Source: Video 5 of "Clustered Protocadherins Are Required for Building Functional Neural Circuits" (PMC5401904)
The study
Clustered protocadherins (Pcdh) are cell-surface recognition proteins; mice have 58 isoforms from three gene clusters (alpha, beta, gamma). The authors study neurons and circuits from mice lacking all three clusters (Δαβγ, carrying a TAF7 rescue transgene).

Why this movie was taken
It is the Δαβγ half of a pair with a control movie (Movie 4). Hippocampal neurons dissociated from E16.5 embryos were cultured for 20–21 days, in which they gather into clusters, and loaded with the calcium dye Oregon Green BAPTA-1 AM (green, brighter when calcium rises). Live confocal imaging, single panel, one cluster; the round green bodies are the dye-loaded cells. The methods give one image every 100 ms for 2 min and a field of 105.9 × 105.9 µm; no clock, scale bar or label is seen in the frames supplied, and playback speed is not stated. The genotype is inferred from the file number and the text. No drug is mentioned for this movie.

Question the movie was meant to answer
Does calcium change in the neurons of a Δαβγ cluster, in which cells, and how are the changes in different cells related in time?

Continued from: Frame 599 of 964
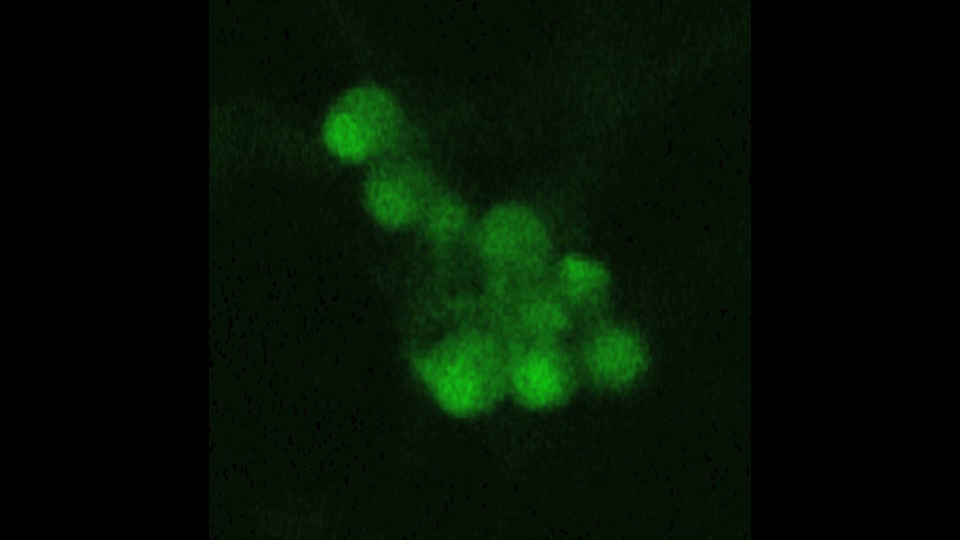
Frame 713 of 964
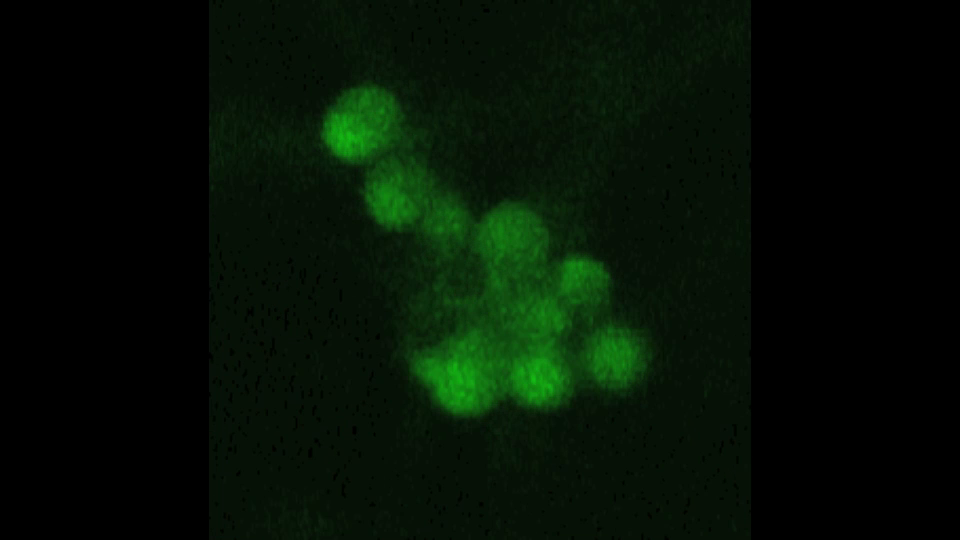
The cluster finishes clearing the fourth burst, and two neurons then become active without a shared burst. At frame 605, while its core is still fading, the left basal neuron brightens abruptly as a ring around the soma; the ring is gone within about a second and the core outlasts it. No other soma follows. This cell has probably fired a few spikes alone, and the ring-then-core sequence in a single responding cell favours calcium passing from cytoplasm into its nucleus.

The remaining cores approach baseline by about frame 637. At frame 691 the middle soma jumps by about a third, and the small chain neuron nearest the clump rises by about a tenth in the same frame. By frame 713 most of that signal has decayed, as in a calcium transient and unlike a lasting focus shift. The basal neurons and the end cell do not rise even at the peak, so this was not a weak shared burst. The two cells, which do not touch, probably share an input or a connection.

The middle soma was also the first to rise before the fourth burst. No shared burst follows by frame 713, about 19 seconds after the fourth if the frames span the 2 minutes, so activity in these cells does not reliably ignite the network.

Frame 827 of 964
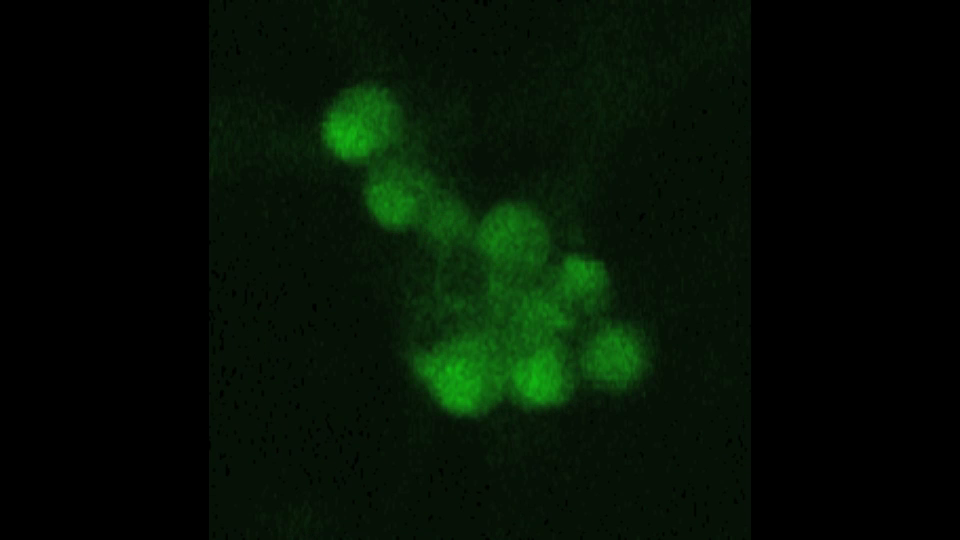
The cluster stays without a fifth shared burst, but the same two parts of it fire separately again. The middle soma returns to rest, then jumps by about a third at frame 767, about ten seconds after its previous event if the frames span the 2 minutes, and is mostly recovered by frame 789. The small chain neuron nearest the clump again rises with it, by about 15 percent, while the basal neurons and the chain's end cell stay flat. A pairing seen twice makes a shared input or a direct connection more likely than chance.

About three seconds later, at frame 791, the left basal neuron fires largely alone. Its cytoplasm brightens by about a third as a complete ring around a dimmer interior and falls back within about half a second, while the core rises less and stays raised for over a second. This clean sequence in one cell, with its neighbours near rest, is strong evidence that ring and core belong to the same neuron, and so for calcium entering the nucleus from the cytoplasm and clearing slowly.

Both sources therefore spike between bursts, and not together. Again no shared burst follows; the shared silence now lasts about 34 seconds, so such firing alone seems insufficient to ignite the network.

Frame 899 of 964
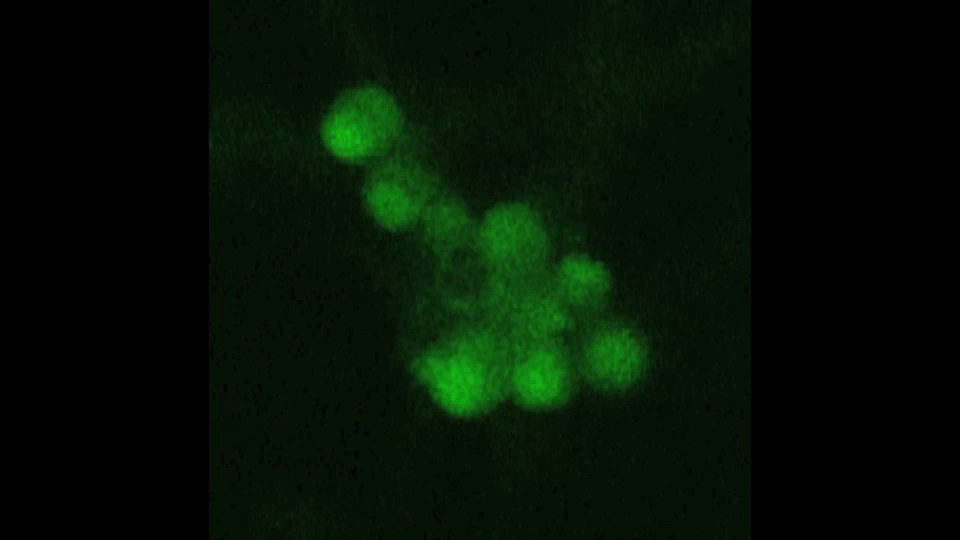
The neurons stay in their shared rest with no fifth burst yet, but near the end of the interval the left basal neuron fires by itself once more. If the frames span the 2 minutes, this adds about nine and a half seconds and brings the silence since the fourth burst to roughly 44 seconds, now the longest pause. All cells are quiet until frame 891. At frame 893 the left basal neuron's core rises by about a tenth and its surround by slightly less; the surround is back at rest by frame 899 while the core is still raised. No other soma follows, so the cell probably fired only a few spikes without recruiting the network.

The middle soma and the small chain neuron, which fired together twice, show no transient here, so their activity is not evidently a steady rhythm.

Shared pauses of about 9, 21, 34 and now at least 44 seconds lengthen in order. Falling excitability, perhaps from dye buffering or light exposure, could contribute, but so few intervals could also reflect chance triggering.

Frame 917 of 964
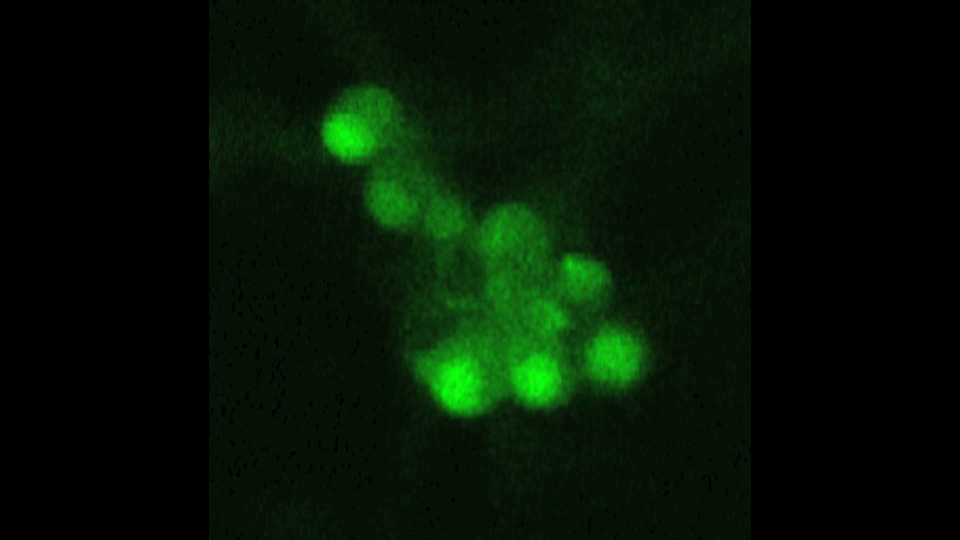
The neurons fire a fifth shared burst, ending a pause of about 44 seconds if the frames span the 2 minutes, so the lengthening silences did not mean that the network had failed. It begins about one second after the left basal neuron fired alone, which may have helped to start it. By frame 901 the basal neurons and the middle of the clump have nearly reached their peak, while the chain's end cell has hardly changed; it rises by frame 903 and peaks at frame 905, as the outermost flank neuron and the neurites leading away also reach full brightness. The cytoplasm of the basal neurons holds near its peak through frame 905, with a second small rise, so firing probably lasts about half a second, longer than in the first, second or fourth burst.

The left basal neuron is first bright around a dimmer interior; then a core lying partly over that zone becomes brightest and outlasts the surround through frame 917. This again fits calcium entering the cytoplasm first and the nucleus later.

The end cell's cytoplasm is late as well as its core, so slow filling of its nucleus cannot explain its delay; it probably fired later, as the burst spread. Line-by-line scanning may account for part of the lag, so the order is provisional.

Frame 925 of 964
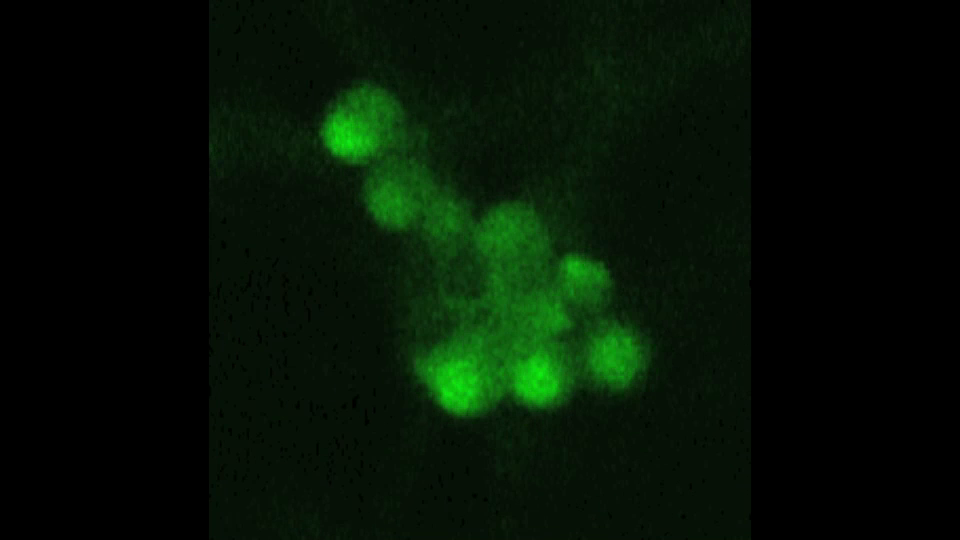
The neurons are clearing the calcium left by the fifth burst, with no renewed firing. If the frames span the 2 minutes, this interval lasts about one second. The cores of the basal neurons and the chain's end cell fade steadily, the outermost flank neuron dims as a whole, and the middle soma and small chain neuron nearest the clump fall modestly. Cells recruited early and late in the burst are therefore recovering together, and the fading core again fits slow nuclear clearance, with calcium diffusing out to be pumped away or returned to stores.

The end cell's core now blends more into its surround. Calcium equalizing between nucleus and cytoplasm could do this, though slightly softer focus may contribute. The tissue around the basal cores also loses signal, so nothing points to an afterdischarge.

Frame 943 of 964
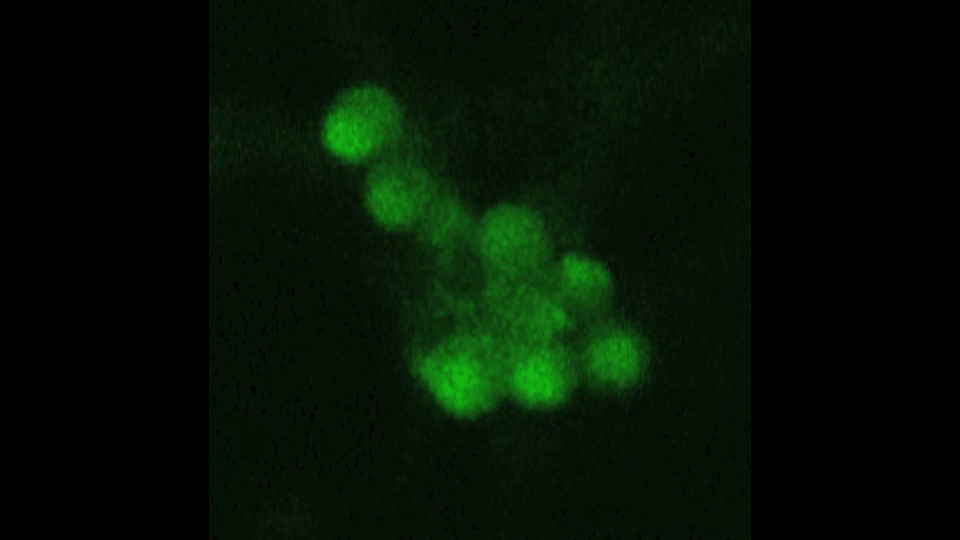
The neurons continue clearing the fifth burst and do not fire again. If the frames span the 2 minutes, this interval lasts about two seconds. The basal cores fade steadily while their surrounds change much less, leaving core and periphery more alike, as after the third and fourth bursts. This repeatability fits slow nuclear clearance, with calcium leaving for cytoplasm that pumps and exchangers have already largely restored.

The outermost flank neuron, the middle soma and the small chain neuron nearest the clump also dim, whereas the large neuron at the top of the clump changes little. Such uneven fading again favours calcium removal over bleaching alone.

The chain's end cell fades too, but its brighter part stays off-centre, reaching the cell's edge. That could be an eccentric nucleus, or a second, overlapping soma, so this cell is weaker evidence for the nuclear reading than the basal pair.

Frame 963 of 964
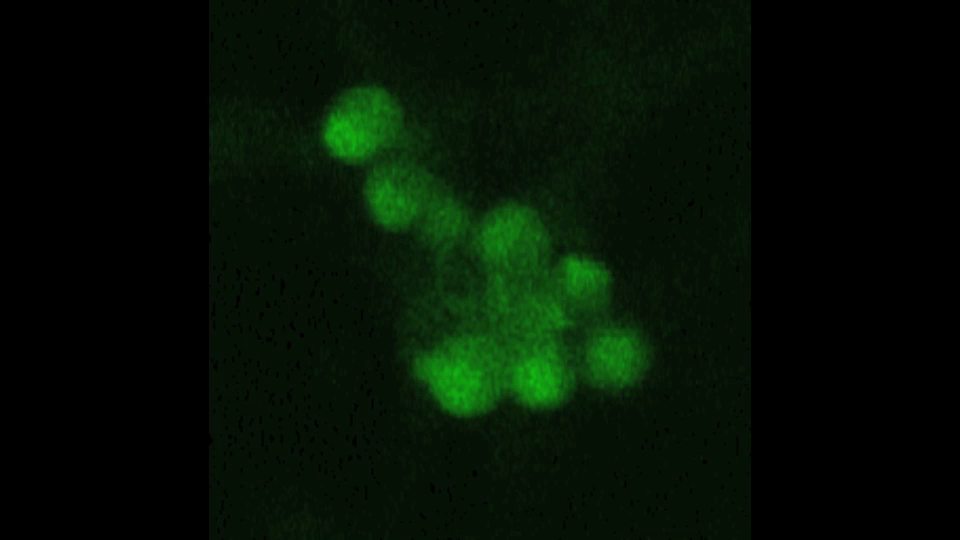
The neurons are nearly recovered from the fifth burst as the recording ends, and none fires again. If the frames span the 2 minutes, this covers about 2.5 seconds. The basal cores and the chain's end cell fade a little further, mostly early on, while their surrounds nearly hold. The middle soma also dims and merges into the tissue around it. This slow tail again fits nuclear calcium draining into cytoplasm that is already near rest.

Over the whole movie, these Δαβγ neurons fired five shared bursts at irregular, lengthening intervals, with uneven participation. Between bursts the middle soma fired twice together with the small chain neuron, and the left basal neuron fired three times alone. Clustered protocadherins therefore seem dispensable for forming a network that can fire together, probably through recurrent synapses, though shared outside input or gap junctions are not excluded. Whether their loss changes burst rate, recruitment or synchrony needs comparison with control clusters, and more than one of each.

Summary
Cultured hippocampal neurons become active together when synapses spread firing among them. Spikes admit calcium, which Oregon Green BAPTA-1 reports as a quick rise, and pumps, exchangers and stores then remove it over seconds. The title card labels this cluster Δαβγ and gives double speed. Assuming the frames after the card span 2 minutes, the cluster fired five shared bursts, at about 3, 12, 33, 68 and 111 seconds. Each rise took about half a second or less. Signal in the cytoplasm usually halved within about a second, but rounded cores in the two basal neurons, probably nuclei, took about one to two and a half seconds.

Recruitment varied: the chain's end cell and the outermost flank neuron joined weakly in the second burst but strongly in the third and fifth, which were also the longest, with signs of repeated firing over about half a second. The pauses lengthened from about 9 to 21, 34 and 44 seconds. Between bursts, the middle soma fired with the small chain neuron at about 84 and 94 seconds, and the left basal neuron fired alone at about 72, 97 and 110 seconds. Resting levels in frames 59, 271, 463, 827 and 963 are similar, so the cells recovered calcium control after every burst.

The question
Yes: calcium changes, mostly as near-simultaneous rises across the cluster (frames 81–83, 147–149, 307–313, 567–569 and 899–905). The basal neurons and the middle of the clump respond most reliably, while the chain and outer flank vary. Firing is not exclusively shared: one or two cells fire apart from the rest near frames 605, 691, 767, 791 and 893.

The movie answers the question clearly for activity and shared timing, but only partly for participation and order: somata overlap, bright cores saturate and line scanning blurs the sequence. It does not identify the coupling mechanism. In the paired control movie, whose card says WT, the one cluster shows small rises, up to about a third over rest and mostly in different cells at different times, with one widely shared rise near its start and none as large as the Δαβγ bursts. The Δαβγ cluster is thus the more synchronized of this pair, but the control clip is shorter, its frame timing is uncertain and each genotype is one cluster, so a genotype effect cannot be concluded.

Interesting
1. Cores brighten after their surrounds and fade later (frames 309–325 and 901–917). The left basal neuron shows the same ring-then-core sequence when it fires alone (frame 791), which makes overlapping somata a poor explanation for that cell. Calcium is probably entering its nucleus, where it could influence gene expression. In other hippocampal neurons calcium crosses the nuclear envelope without measurable delay [PMC1950097], so distance, slow removal or nuclear dye behaviour would have to explain the lag. A nuclear-targeted calcium sensor with a DNA stain would test it.

2. The cells that fire between bursts also tend to lead them: the left basal neuron's edge rises first in the third burst (frame 307), the middle soma first in the fourth (frame 567), and the left basal neuron fires about one second before the fifth. Most of their separate firing ignites nothing. They may be excitable cells that trigger bursts only when the network is ready, or followers of an unseen driver; confidence is moderate to low. Patch stimulation of each cell, with glutamate-receptor blockers, would separate these.

3. Pauses lengthen while the network can still recruit widely, as the fifth burst shows. Slow adaptation, light exposure or dye buffering could reduce burst initiation, but four intervals may simply reflect chance, so confidence is low. Longer recordings at different light doses and dye loads, with electrode recordings of unloaded cultures, would test this.

